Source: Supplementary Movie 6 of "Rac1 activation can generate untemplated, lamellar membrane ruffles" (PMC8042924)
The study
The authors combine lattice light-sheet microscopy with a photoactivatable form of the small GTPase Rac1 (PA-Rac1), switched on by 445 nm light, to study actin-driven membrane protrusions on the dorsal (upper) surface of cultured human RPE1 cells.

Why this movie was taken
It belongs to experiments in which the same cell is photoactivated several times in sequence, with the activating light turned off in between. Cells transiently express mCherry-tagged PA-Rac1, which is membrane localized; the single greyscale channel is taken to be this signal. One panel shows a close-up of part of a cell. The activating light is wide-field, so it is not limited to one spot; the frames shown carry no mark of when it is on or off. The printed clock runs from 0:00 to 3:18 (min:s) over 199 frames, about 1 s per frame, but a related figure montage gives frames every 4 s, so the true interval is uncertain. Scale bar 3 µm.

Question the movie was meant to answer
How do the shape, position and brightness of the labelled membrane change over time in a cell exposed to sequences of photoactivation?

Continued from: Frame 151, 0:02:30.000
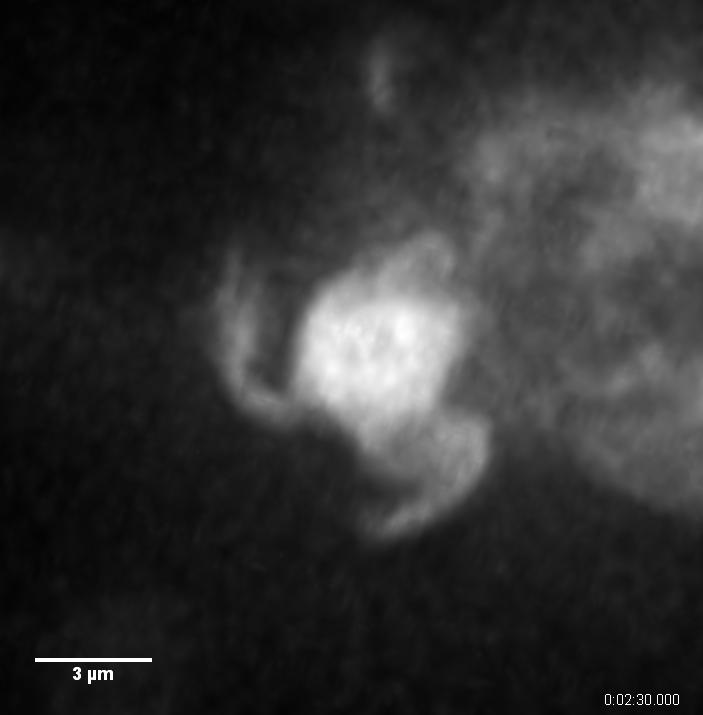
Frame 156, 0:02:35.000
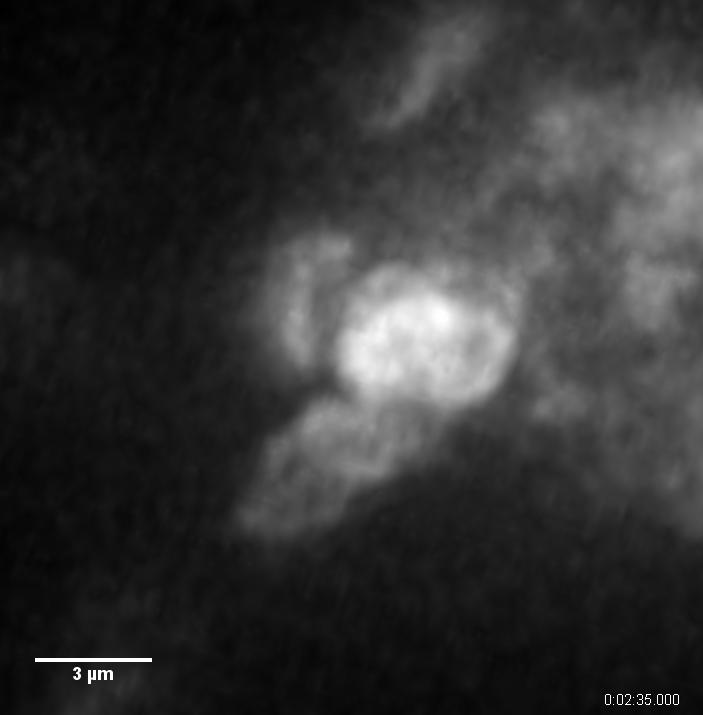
The dorsal membrane lays its bent lower sheet open into a broad tongue and swings it around the main mass. The inner angle fills by 2:32, and by 2:33–2:34 a brighter rim encloses a dimmer interior about 5 µm long, resembling a tilted sheet seen partly face-on or a shallow trough. Its tip sweeps about 3.5 µm away from the older active region in 5 s, then the tongue narrows and dims. Bending of a sheet hinged at the mass, probably with some edge assembly, explains this speed better than tip growth alone.

The opposite hook loses its visible link to the mass by 2:33 and shortens, probably by local disassembly or by leaving the imaged plane. From 2:33, the core forms a rounded rim about 2 µm wide around a dimmer centre. This is the clearest candidate for a macropinocytic cup so far, although a curled fold is equally possible.

The distant ridge lengthens to about 4 µm, so protrusion continues beyond the main mass.

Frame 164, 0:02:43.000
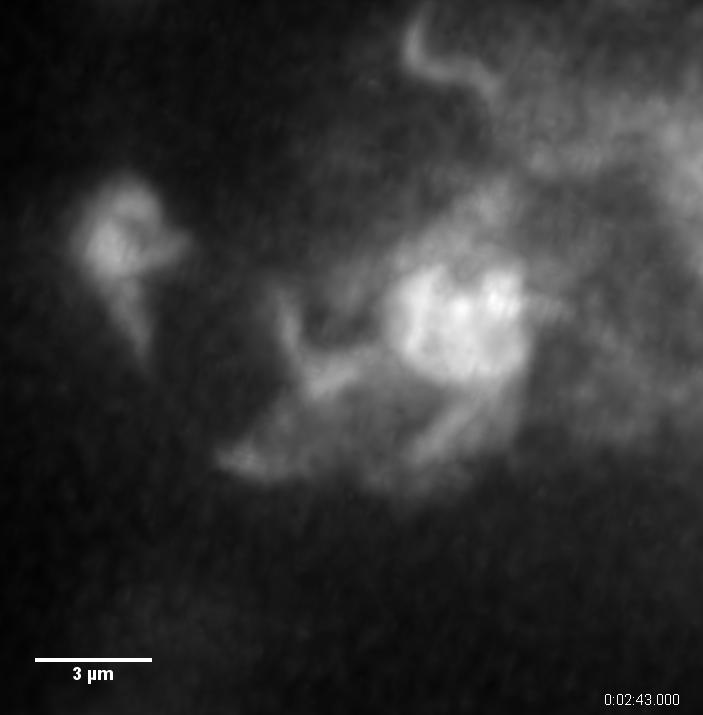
The dorsal membrane unfurls new sheets from its main mass while the bright core shrinks a little without brightening, so it is probably giving up membrane rather than packing further. The outer hook leans against the core and blurs by 2:39, so its earlier loss of a visible link did not mean it was simply disassembling. Meanwhile a ridge sharpens along the tongue's upper edge at 2:38, points outward by 2:40, then bends upward into an arm nearly 3 µm long. Two short folds also emerge beneath the core, and by 2:43 dimmer sheet spans the space between one of them and the tongue. Arp2/3-driven assembly along edges probably drives this, with sheet bending accounting for the fastest swings.

A separate ruffle brightens on outlying quiet membrane from 2:38, moves about 2 µm toward the mass and curls into a loop with a tapering tail. Retrograde actin flow could carry it, but successive membrane rising would look similar.

The core dims most at 2:40, when its rounded rim is widest, then partly recovers as the rim becomes uneven and notched without releasing a visible vesicle, favouring curled folds over a sealing cup. The distant ridge swings and kinks. New light could sustain this widespread activity, but local control still seems necessary.

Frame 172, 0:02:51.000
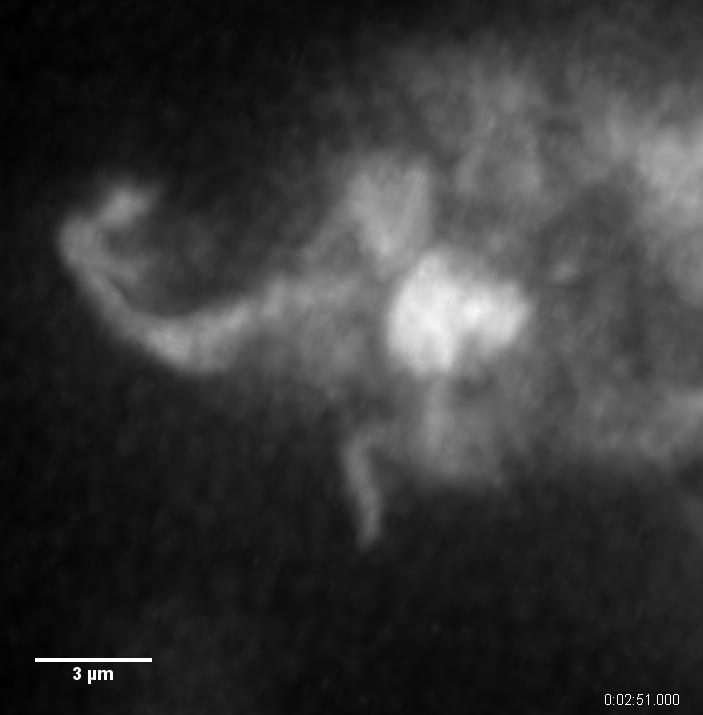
The dorsal membrane joins its outlying ruffle to the main mass, building one long curved sheet. The ruffle's tail and the tongue close a gap of about 3 µm by 2:45–2:46. If the printed clock is right, that is probably too fast for edge growth alone, so the sheets may have bent together, or membrane between them may have risen into the imaged plane. By 2:50 the junction has sharpened into a smooth crest, roughly 10 µm long at 2:51, while the ruffle's loop opens into a hook.

Beneath the core, a fold curls by 2:48 into a ring just over 2 µm wide, the neatest cup-like shape so far. By 2:50 it has become an open S-shaped ridge, so it was probably a curled sheet rather than a sealing macropinocytic cup. The arm above curves toward the core, briefly frames a pocket, then gives way to a dense patch as the pocket fills.

The distant ridge lengthens into an S-shape by 2:46 but dissolves into diffuse folds by 2:50. The core changes outline without shrinking much, so protrusion continues without drawing it down visibly.

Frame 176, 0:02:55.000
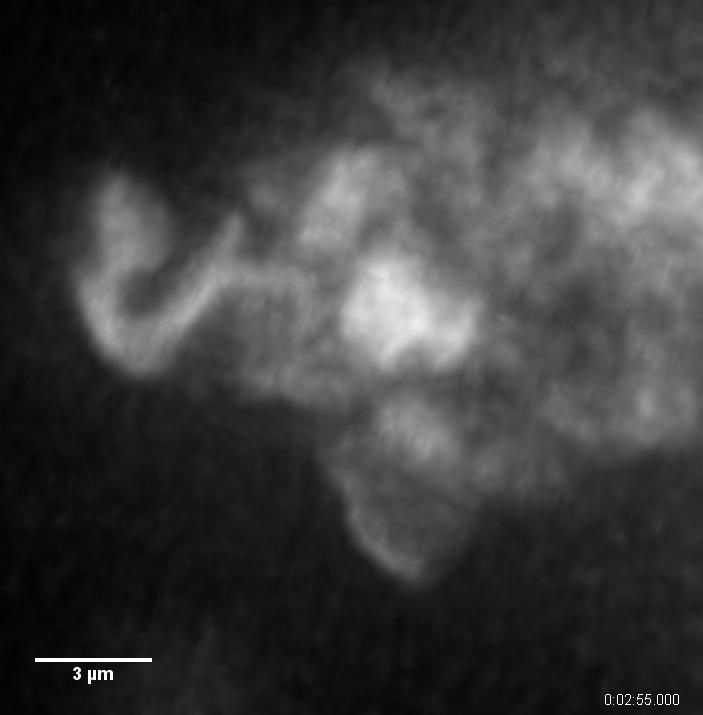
The dorsal membrane buckles its long crest into a deep U and spreads fresh sheet beneath the core. The core and the dense fold above it shift a little over 1 µm toward the crest, while the hook's outer bend moves slightly inward. The crest is therefore probably squeezed lengthwise and folds, much as a flexible sheet would. By 2:55 its inner arm pokes past the junction, where a fainter ridge continues toward the core, so the crest was probably overlapping sheets rather than one. The hook fills into a broad lobe, and the pocket between the arms narrows but stays open.

Below the core, the narrow ridge becomes the bright edge of a dim, triangular veil by 2:53. Its tip advances about 1.5 µm and rounds by 2:55, fitting Arp2/3-driven edge growth, although an upright sheet tilting face-on would look similar. The core dims slightly, so it may be feeding membrane into these sheets or just loosening. The older region's folds become more distinct too, suggesting Rac1 activity persists broadly.

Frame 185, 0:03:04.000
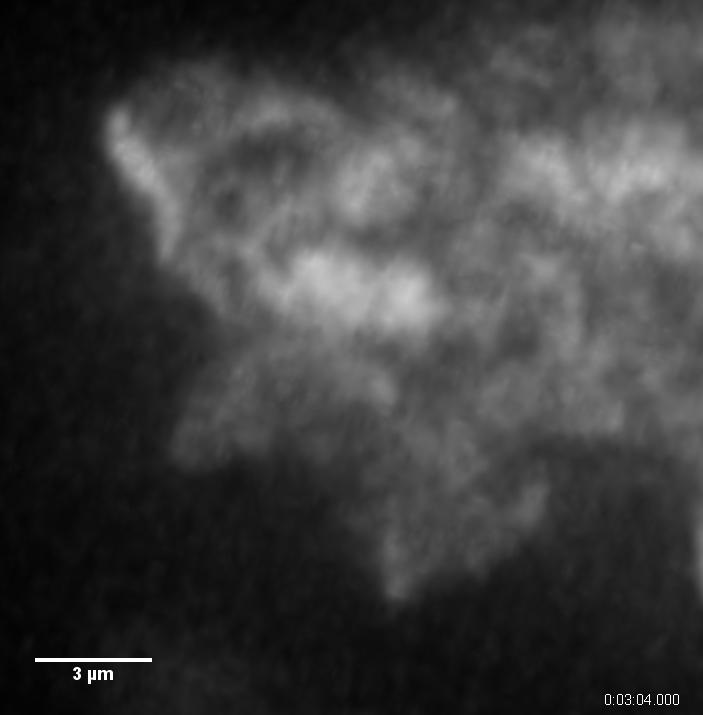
The dorsal membrane spreads its main mass into a wider apron of thin sheets, and the packed core loosens. By 3:04 the core has dimmed and stretched from about 3.5 to nearly 5 µm, while dim membrane extends on several sides. This strengthens the idea that stacked folds are feeding the new sheets, although core membrane tilting or leaving the imaged plane could contribute.

The deep U fills into a rounded patch by 2:58, then sharpens from 3:01 into a 4 µm ridge at the outer border. Its pocket was therefore more likely covered by its folding arms than sealed. Between this ridge and the upper fold, sheet surrounds a broad dimmer area that shrinks and becomes mottled, with no vesicle clearly released.

Below, a narrow fold extends outward by 2:58, curls into a loop by 3:00, then broadens. The triangular veil widens and rounds before its margin breaks into two points after 3:01, probably through uneven actin assembly or local folding. Broad spreading fits sustained Rac1 activity, but does not reveal the light state.

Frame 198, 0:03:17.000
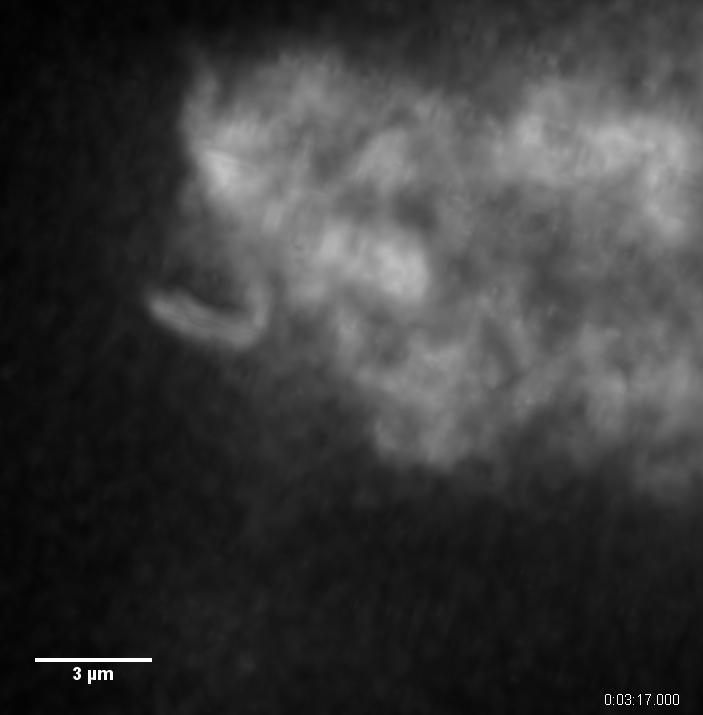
The dorsal membrane takes back much of its thin apron, curling the sheets at their edges and folding them in. The outer ridge curls into a loop by 3:06, which fills into a compact patch by 3:08 and ends about 2 µm further inward. The pocket beside it flattens to a slit, so collapse again fits better than cup sealing. Below, the veil's two points fold into a kinked ridge by 3:08 and a loop by 3:10, then blend into a rounded margin about 3.5 µm further back. Actin disassembly at the edges, with membrane tension or myosin pull, probably drives this.

The core shortens to about 3 µm without brightening, so the returning membrane is not simply restacked there. Part of the apron lingers as a dim patch that fades after 3:13, while its inner portion sharpens into a J-shaped ridge about 4 µm long, through fresh assembly or a sheet turning edge-on. With the movie nearly over, retraction alongside this new ridge shows no clear return to quiet.

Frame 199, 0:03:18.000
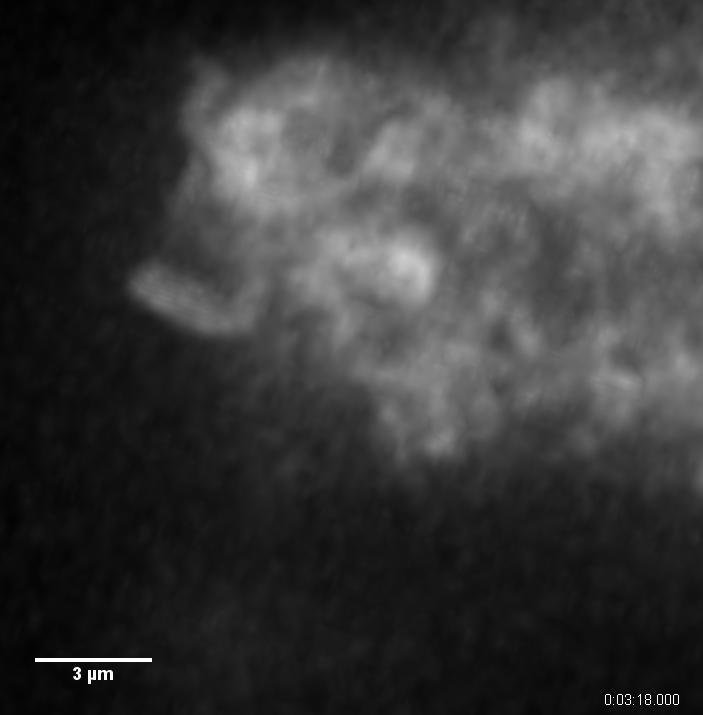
The dorsal membrane is still ruffling as the movie ends, mainly by bending sheets it has already raised. The J-shaped ridge shifts outward over this last second, about 0.6 µm at its free tip but only about 0.3 µm at its bend. It also looks broader, while its short arm dims. This uneven movement suggests a sheet swinging about its inner end and tilting more face-on, since edge growth alone would probably be slower, though some actin assembly could contribute. The dense fold at the mass's outer border broadens and rounds inward, and the core keeps its place and size, with only modest internal rearrangement.

The surface therefore finishes far more folded than it began, with ruffles in both the main mass and the older region. Activity rose and fell without a clear return to the starting quiet, so these frames alone cannot separate repeated light pulses from ongoing ruffling. Individual folds grew and collapsed out of step throughout, which fits Rac1 permitting protrusion while local actin turnover and membrane mechanics probably shape it.

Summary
In RPE1 cells, light-unmasked Rac1 can recruit WAVE and Arp2/3, whose branched actin pushes dorsal membrane into sheets; the mCherry tag shows where PA-Rac1 and membrane crowd, not Rac1 activity. The membrane began nearly smooth (0:00), raised ridges from about 0:08, then crumpled them into patches by 0:50. It rebuilt longer sheets by 1:15 and, after these collapsed, a looped network by 1:34, growing partly from a patch that had persisted since 1:11. From 1:43 to 2:12 the network drew into a bright, rounded mass about 4 µm across, probably stacked folds gathered by actin disassembly, myosin or membrane tension. From 2:18 sheets re-emerged from its flanks; they joined an outlying ruffle around 2:45–2:51 and spread as an apron by 3:04 while the core dimmed. Much of the apron folded back by 3:17, yet ruffling continued at 3:18. Neighbouring folds often grew and collapsed out of step, so local actin turnover and membrane mechanics probably shape what Rac1 permits.

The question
Partly answered. The labelled membrane changes from faint, diffuse signal (0:00) to a network of thin sheets (1:43), a compact bright body (2:12), spreading sheets (2:43) and broad ruffling (3:18). Ruffles recur in neighbouring regions but not in exactly fixed places: the main mass arises where smaller ridges had already come and gone since 0:25, and its core shifts toward the older active region between 2:02 and 2:45 before moving partly back. Core brightness peaks around 2:05, stays high until about 2:28, then falls in steps as sheets spread. This movie alone cannot tie these changes to each photoactivation because its light state is unmarked. Additional files 4 and 5 appear to show the same cell and event from another orientation, with the mass standing at the top of the cell. Aligned by shape, file 5 is labelled laser on for about 0:57–1:22 and off for about 1:41–2:11, so long sheets form in light and compaction falls in darkness. Its caption says the dense structures unfurl when photoactivation restarts, but its labels during unfurling are off in one view and absent in the other, so that link is not confirmed here. The two clocks also differ about 2.5-fold, so all speeds are provisional, and an unstimulated comparison is lacking.

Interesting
First, the compact mass may act as a local membrane store. Its core brightens as the mass shrinks (2:02–2:05) without a rise in the summed signal around it, then dims while sheets spread (2:28–2:40 and 2:51–3:04). Crowding therefore explains the brightness better than PA-Rac1 enrichment. Confidence is moderate, since tilt and focus could contribute. Volumetric imaging with an inert membrane marker, plus myosin inhibition, would test this.

Second, cup-like loops repeatedly fill, flatten or open (2:20–2:26, 2:48–2:50) without visible vesicle release. Rac1 may raise cups more readily than it seals them; in macrophages, persistent PA-Rac1 activation stalls cups, switching it off lets some close, and many collapse [PMC8203412]. Confidence is low, because one view could miss sealing. Fluid-phase dextran uptake, imaged in three dimensions across light-on and light-off periods, would tell.

Third, adjacent folds meet opposite fates, as at 1:43 and 2:22, and the long crest buckles at 2:51–2:55. Local Arp2/3 regulation and sheet mechanics may decide each fold's fate. Confidence is moderate for local control, lower for buckling. Simultaneous actin, WAVE and membrane-tension reporters, with brief Arp2/3 inhibition, could separate assembly from passive bending.

